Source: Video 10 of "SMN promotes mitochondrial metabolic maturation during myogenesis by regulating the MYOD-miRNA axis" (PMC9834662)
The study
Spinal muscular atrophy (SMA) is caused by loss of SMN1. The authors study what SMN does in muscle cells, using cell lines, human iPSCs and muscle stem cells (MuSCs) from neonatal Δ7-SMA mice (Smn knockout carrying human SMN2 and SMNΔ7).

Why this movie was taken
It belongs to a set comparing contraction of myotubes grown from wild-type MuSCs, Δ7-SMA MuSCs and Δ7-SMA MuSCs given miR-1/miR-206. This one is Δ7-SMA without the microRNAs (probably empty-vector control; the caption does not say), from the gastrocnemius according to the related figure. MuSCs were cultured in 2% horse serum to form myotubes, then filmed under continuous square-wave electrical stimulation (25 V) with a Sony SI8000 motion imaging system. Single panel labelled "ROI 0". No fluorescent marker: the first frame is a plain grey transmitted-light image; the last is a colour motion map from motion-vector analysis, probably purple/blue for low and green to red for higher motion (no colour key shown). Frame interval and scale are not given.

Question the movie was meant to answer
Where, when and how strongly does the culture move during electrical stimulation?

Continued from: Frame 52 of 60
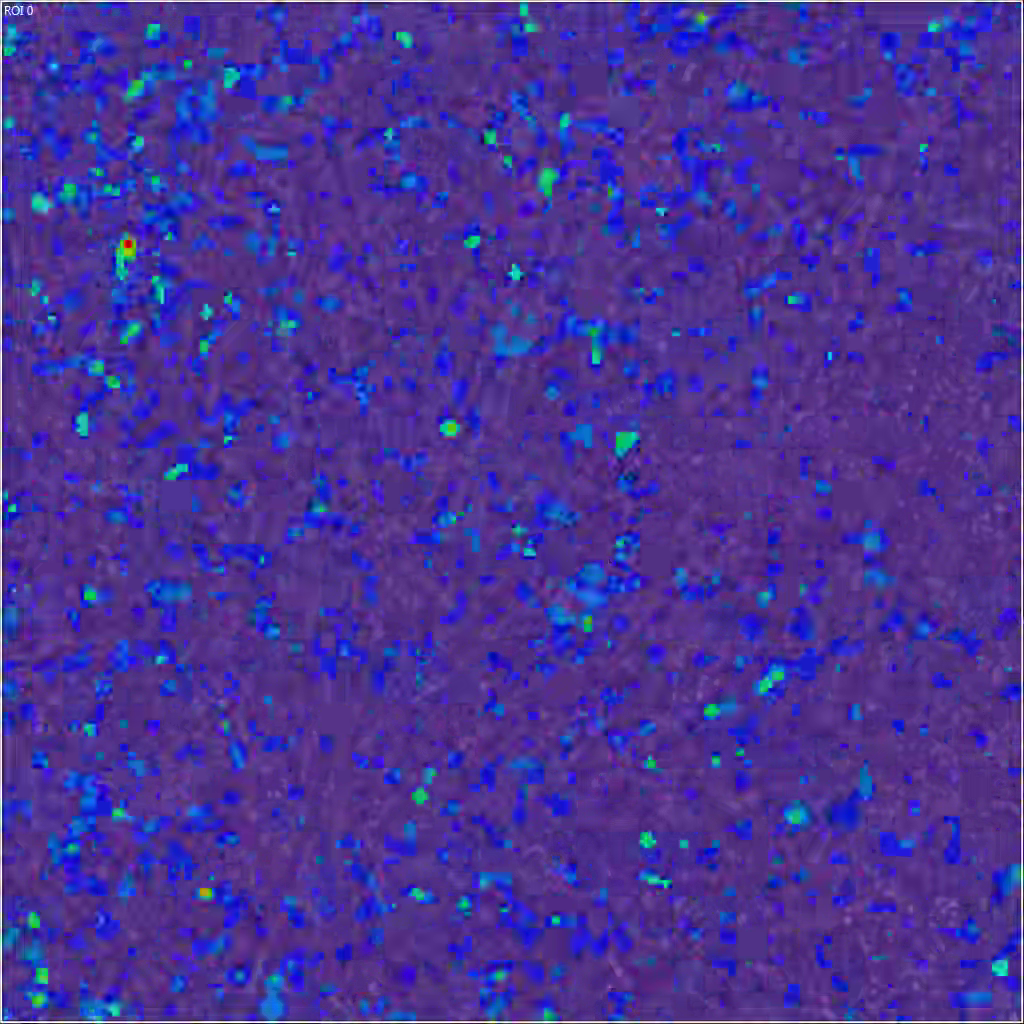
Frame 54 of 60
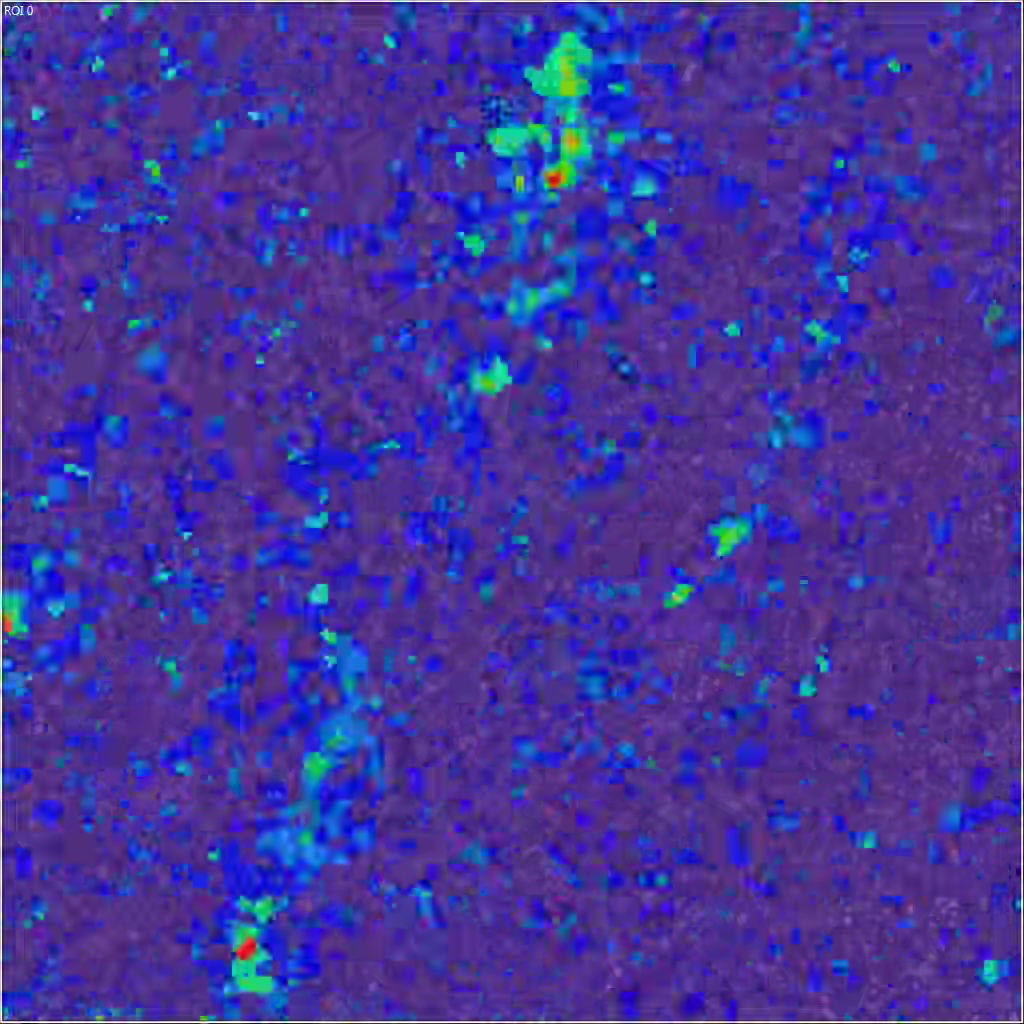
The Δ7-SMA myotubes contract together for the fourth time, so they remain excitable late in the recording. From near-stillness one frame earlier, the broad zone and the converging pair start at once at opposite ends of the culture, with a fainter, broken track along the curved side myotube and a small spot at another field edge. The quiet gap between the main tracks fits separate myotubes driven by a shared trigger.

The shared rounds have now come 16, 17 and 16 frames apart. A separate microRNA-treated culture of the same study moves at the same spacing, which points to the stimulator rather than to an internal rhythm of these cells. The lone contraction between the first two rounds was then probably spontaneous.

Strong movement is confined to short segments, with weaker motion between. Catching only part of the shortening in this frame could explain that, as in the second round; partial sarcomere assembly or uneven anchorage could add to it. Fatigue cannot be inferred.

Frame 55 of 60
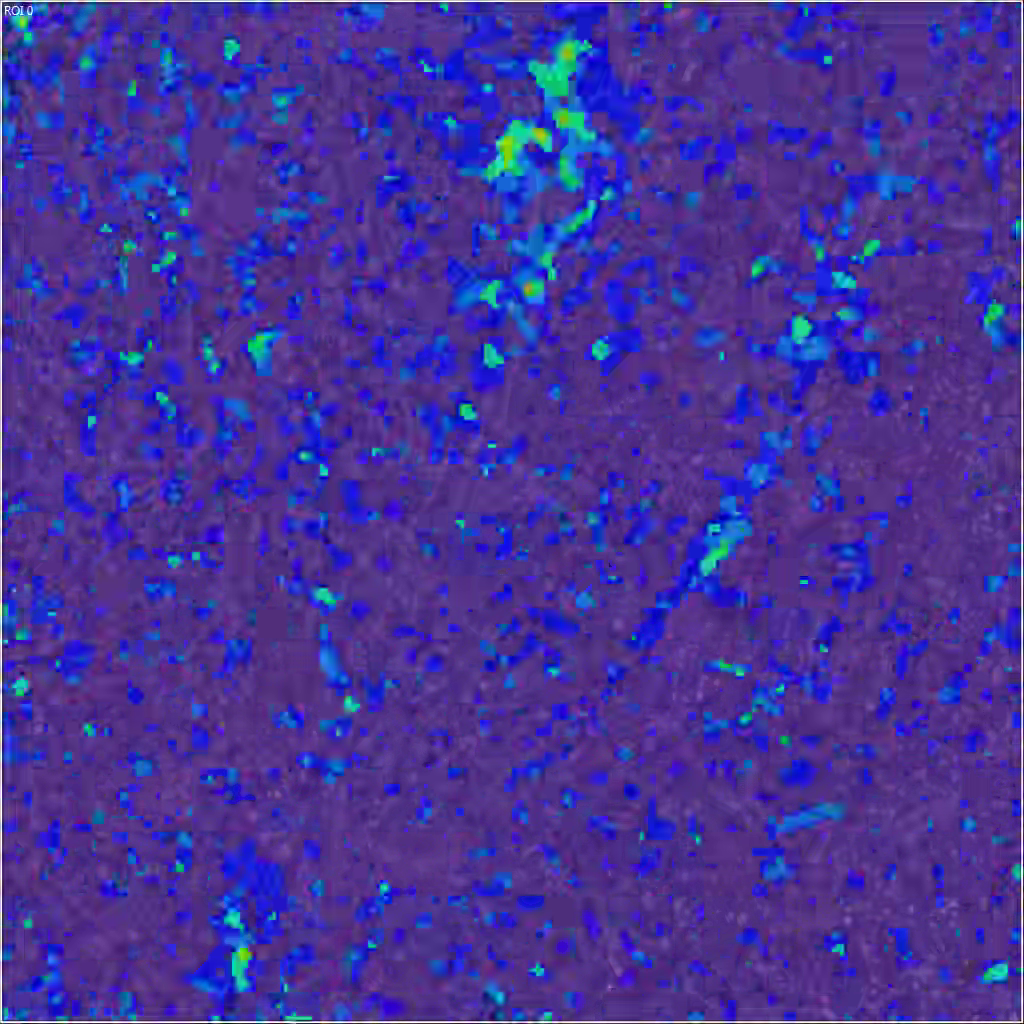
The Δ7-SMA myotubes are completing one shortening that spans two frames. The converging pair is winding down, with only its end segment still moving, while the broad zone goes on moving in a forked pattern where myotubes branch or cross. The second round also carried over into a second frame, whereas the first and third fitted mostly within one. Because the transmitted-light recording shows the broad zone reaching a similar displacement in every round, the difference probably lies in where the frames fall during the twitch, not in a slower contraction.

The curved side track, broken one frame ago, now forms a longer, more continuous line along the shared diagonal. In the transmitted-light recording its curved middle has shifted toward the inside of the bend, as a bent cell does when it shortens and straightens, and it has pulled its upper stretch toward it. That upper stretch has moved only weakly so far.

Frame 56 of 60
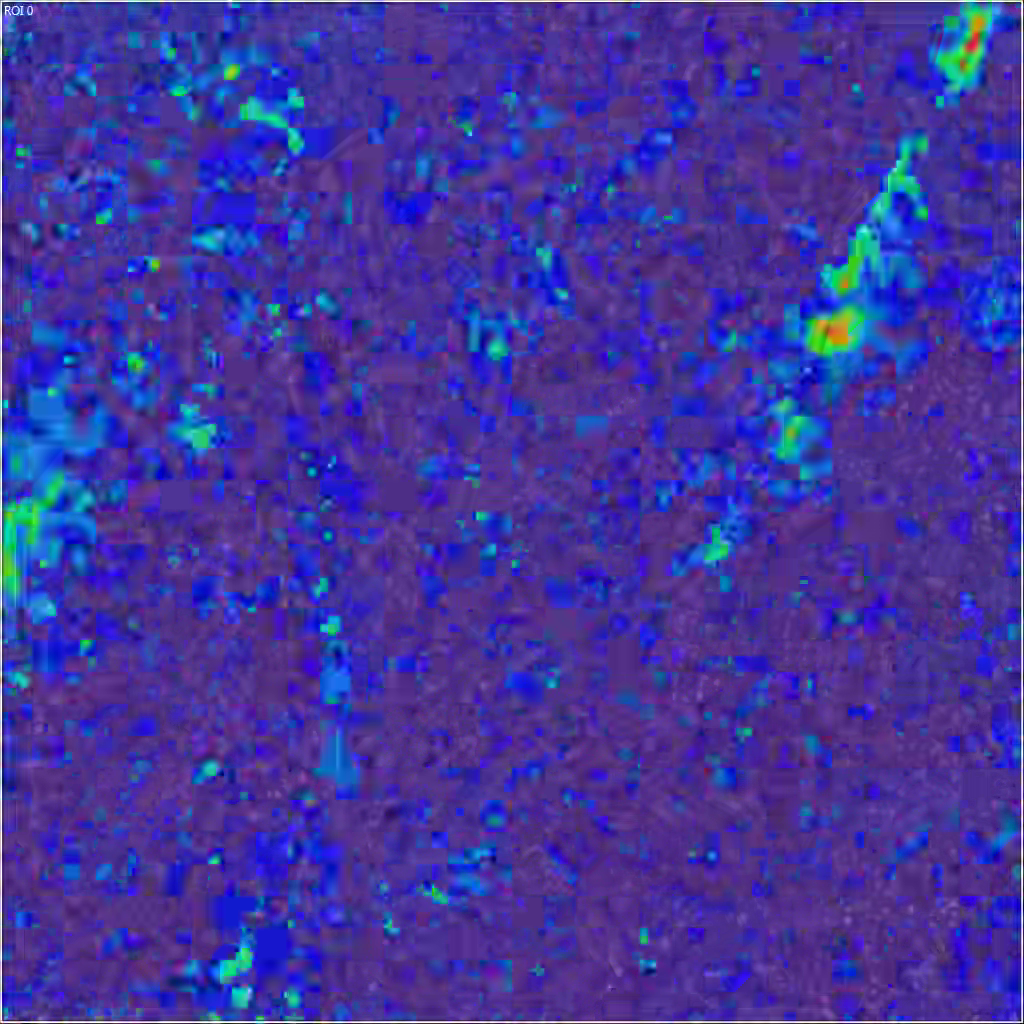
The upper part of the curved side myotube is now contracting strongly, just as the forked broad zone falls to background. Its movement runs in a beaded line along the shared diagonal out to the field edge, strongest in the stretch that was weak a frame ago. In the transmitted-light recording this stretch had just been pulled toward the curved middle; now its lower end moves back while its field-edge end moves inward. The ends draw together, so this is a late contraction and not lengthening. The same stretch has moved one or two frames after every shared onset, so the delay is a lasting property of this cell or segment.

On the opposite side, a zone at the other field edge starts, with a strong core and a weaker fringe that probably includes passive cells being dragged, and the beaded myotube near it moves weakly.

A single trigger with fixed delays now fits well. Being stretched by the earlier cells could help trigger the upper stretch, but that is a guess. The late sites are far apart with quiet tissue between, which argues against spread from cell to cell.

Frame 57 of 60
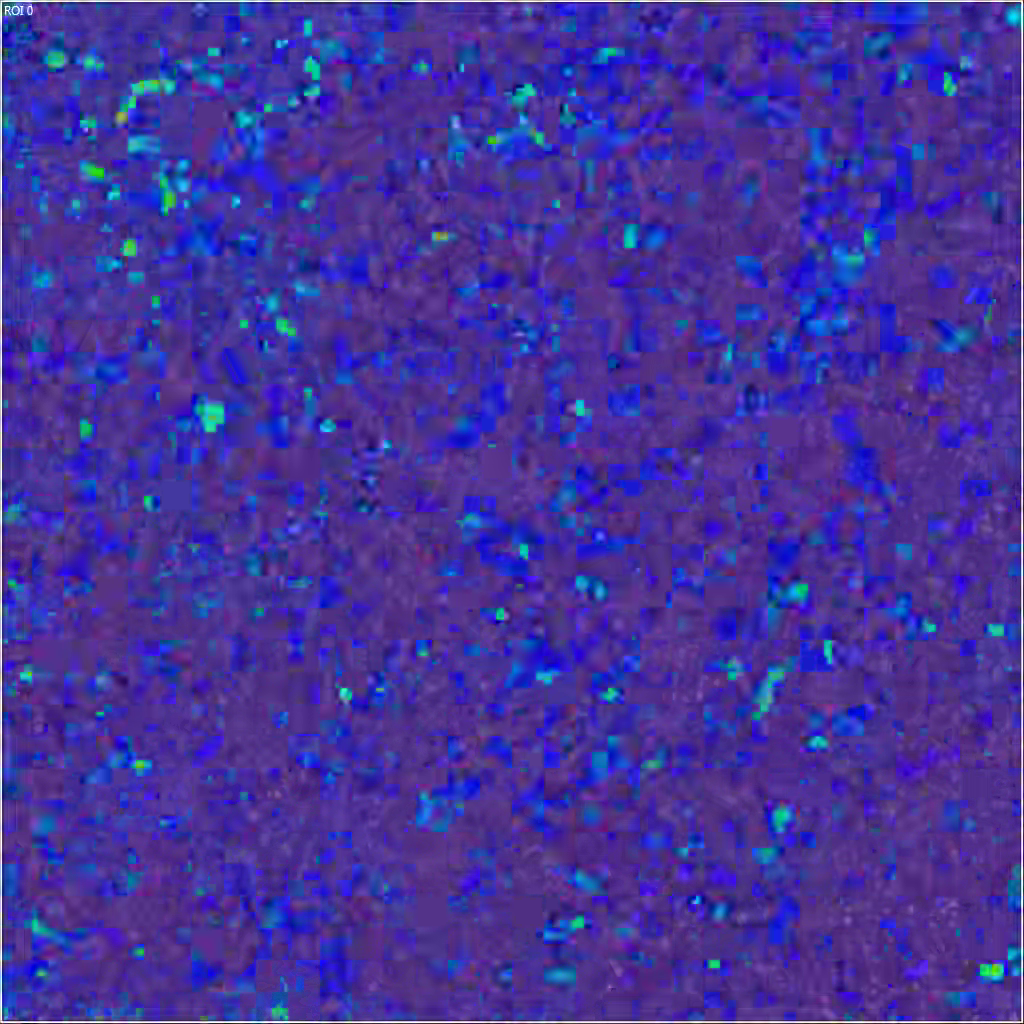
Movement has stopped at both late sites, but the culture is still contracted. The upper side myotube, strongest a frame ago, has lost its beaded track right out to the field edge. The zone at the opposite edge has stopped too, its fringe together with its core, which again fits passive neighbours being dragged. No other myotube has taken over.

The transmitted-light recording shows the broad zone, the converging pair and the curved side myotube still displaced close to their peak, three frames after they started. As in earlier rounds, the quiet map means that early and late responders are held short together, presumably while calcium stays raised. Relaxation has hardly begun.

A weak, broken patch persists along the upper side myotube, little above the flicker and too faint to interpret. Short spots scattered elsewhere, commonest in one corner, form no long track and are probably vibration, loose bodies or matching noise.

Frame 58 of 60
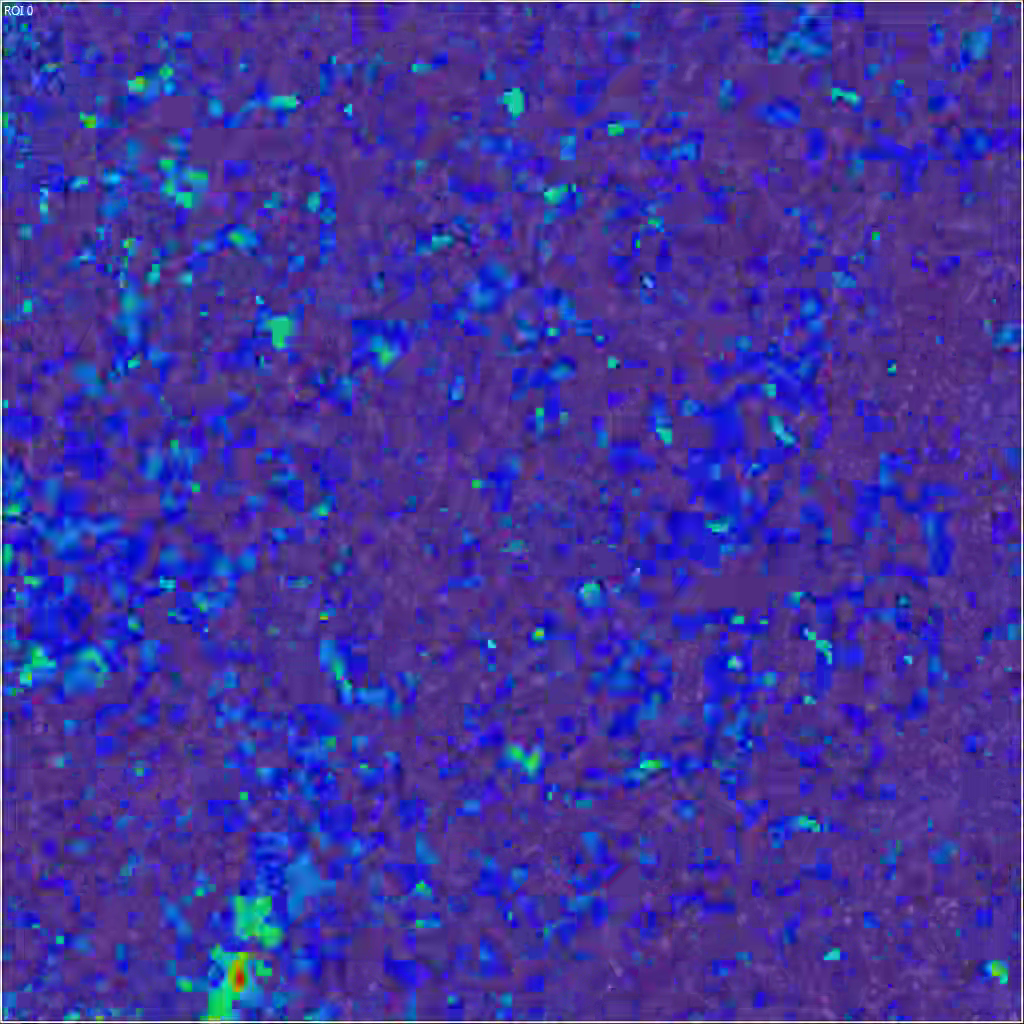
The converging pair has started to lengthen, ahead of the other myotubes. Movement reaches the field edge at the pair's lower end, with a small fast core and weaker motion a little way inward along the shared diagonal. The same place moved four frames after the second and third shared onsets, and this is again four frames after onset. In the transmitted-light recording the pair is sliding back toward its starting position, so this is relaxation rather than a fresh contraction or spontaneous firing.

It is stronger than the pair's earlier returns, perhaps because more of the release fell within one frame. The broad zone and the curved side cell are still mostly held short, so the pair again releases first. Faster calcium clearance there, or a stiffer attachment pulling it out, could explain that; the movie reports neither.

Weak patches have also increased along the adjacent side of the culture. They are diffuse and trace no myotube, so passive settling or matching noise is likelier than contraction.

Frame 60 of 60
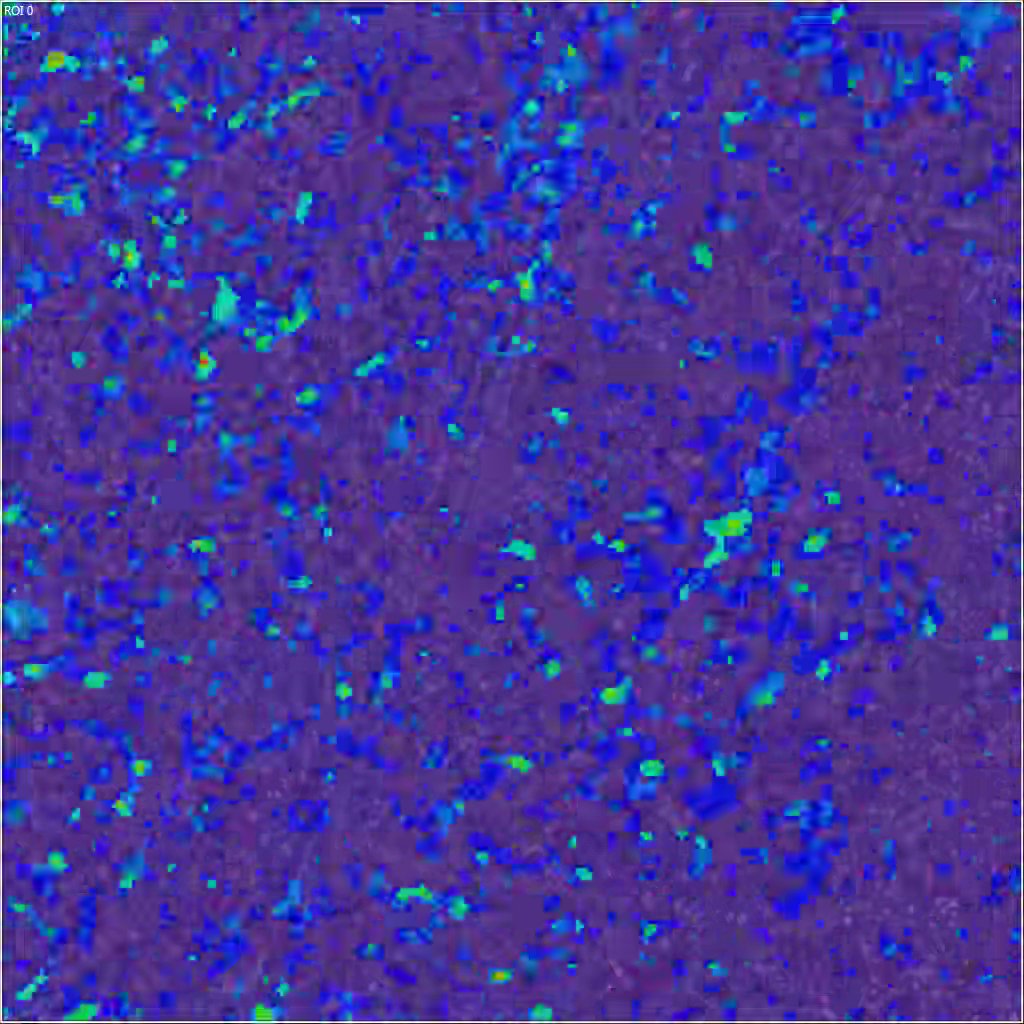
The remaining Δ7-SMA myotubes begin to lengthen, and the recording ends during relaxation. As the converging pair's strongest movement fades, a narrow stretch at the opposite field edge moves moderately, then breaks into faint patches one frame later. It is the core of the broad zone, which moved the same way five frames after the second and third shared onsets. Over the same two frames the curved part of the side myotube strengthens along the shared diagonal, as it also did then. In the transmitted-light recording the broad zone, the pair and the curved cell all move back toward rest, so these are returns rather than new twitches. The other scattered spots form no tracks.

Overall, some myotubes contract repeatedly and in a reproducible order without added miR-1/miR-206: a shared onset, late shortening in a few stretches, a hold, then slow release. Much of the culture hardly moves. Without wild-type cells in view, this movie alone cannot attribute that to SMN loss.

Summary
Δ7-SMA muscle stem cells had fused into sparse, roughly parallel myotubes lying over a granular layer, probably mononucleated cells (frame 1). In skeletal muscle, membrane depolarisation opens calcium release from the sarcoplasmic reticulum, myosin pulls on actin, and SERCA then returns the calcium.

Several myotubes here completed enough of this chain to contract repeatedly. The broad forked zone, the converging pair and the curved side cell started together at frames 5, 21, 38 and 54. One or two frames later, the upper side myotube and a beaded myotube on the opposite side moved (frames 6–7, 23, 39–40, 56). The transmitted-light recording of the same culture shows that the cells then stay short for about four frames. The pair lengthens first (frames 25, 42, 58) and the broad zone about a frame later (26, 43, 59). The pair also moved alone at frame 14. Frame interval is unknown, so these times cannot be converted to seconds.

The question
The movie answers most of it. Where: movement follows the same few myotubes each round, and much of the culture barely moves. When: shared rounds come 16–17 frames apart. Separate microRNA-treated cultures show the same spacing, so it is probably the stimulus interval, although no pulse marker is shown; frame 14 is then probably spontaneous. How strongly: the map reports relative speed, not force. Rounds at frames 21 and 54 look weaker than those at 5 and 38, yet the broad zone's peak shift is similar in all four, about 0.2% of the field width; the weaker maps probably split one shortening between two frames. Low motion can also mean a cell held short. No comparison culture appears in this movie, so an SMN or microRNA effect is untested here.

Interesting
1. Some stretches contract late at a repeatable lag of one or two frames. In the transmitted-light recording their ends draw together, so this is shortening, fairly certainly. Why they lag is unknown: later excitation, a second cell end to end, or stretch by the first cells. Fast imaging of calcium and membrane voltage would show which.

2. Shortening is fast, held for about four frames, and undone slowly. The map shows the fast phase clearly and nearly hides the slow one. Similar late movement about five frames after onset occurs in a microRNA-treated culture, so the hold is not obviously specific to untreated Δ7-SMA cells. Calcium imaging would separate lasting calcium from slow mechanical recoil.

3. The fastest segments recur at the same places, on the lower pair (frames 5, 14, 38, 54) and the broad zone (5, 38, 54), suggesting lasting local differences in sarcomere maturity or anchorage. The recurrence is fairly certain, the cause is not. Staining the filmed cells for α-actinin and adhesions could test it.

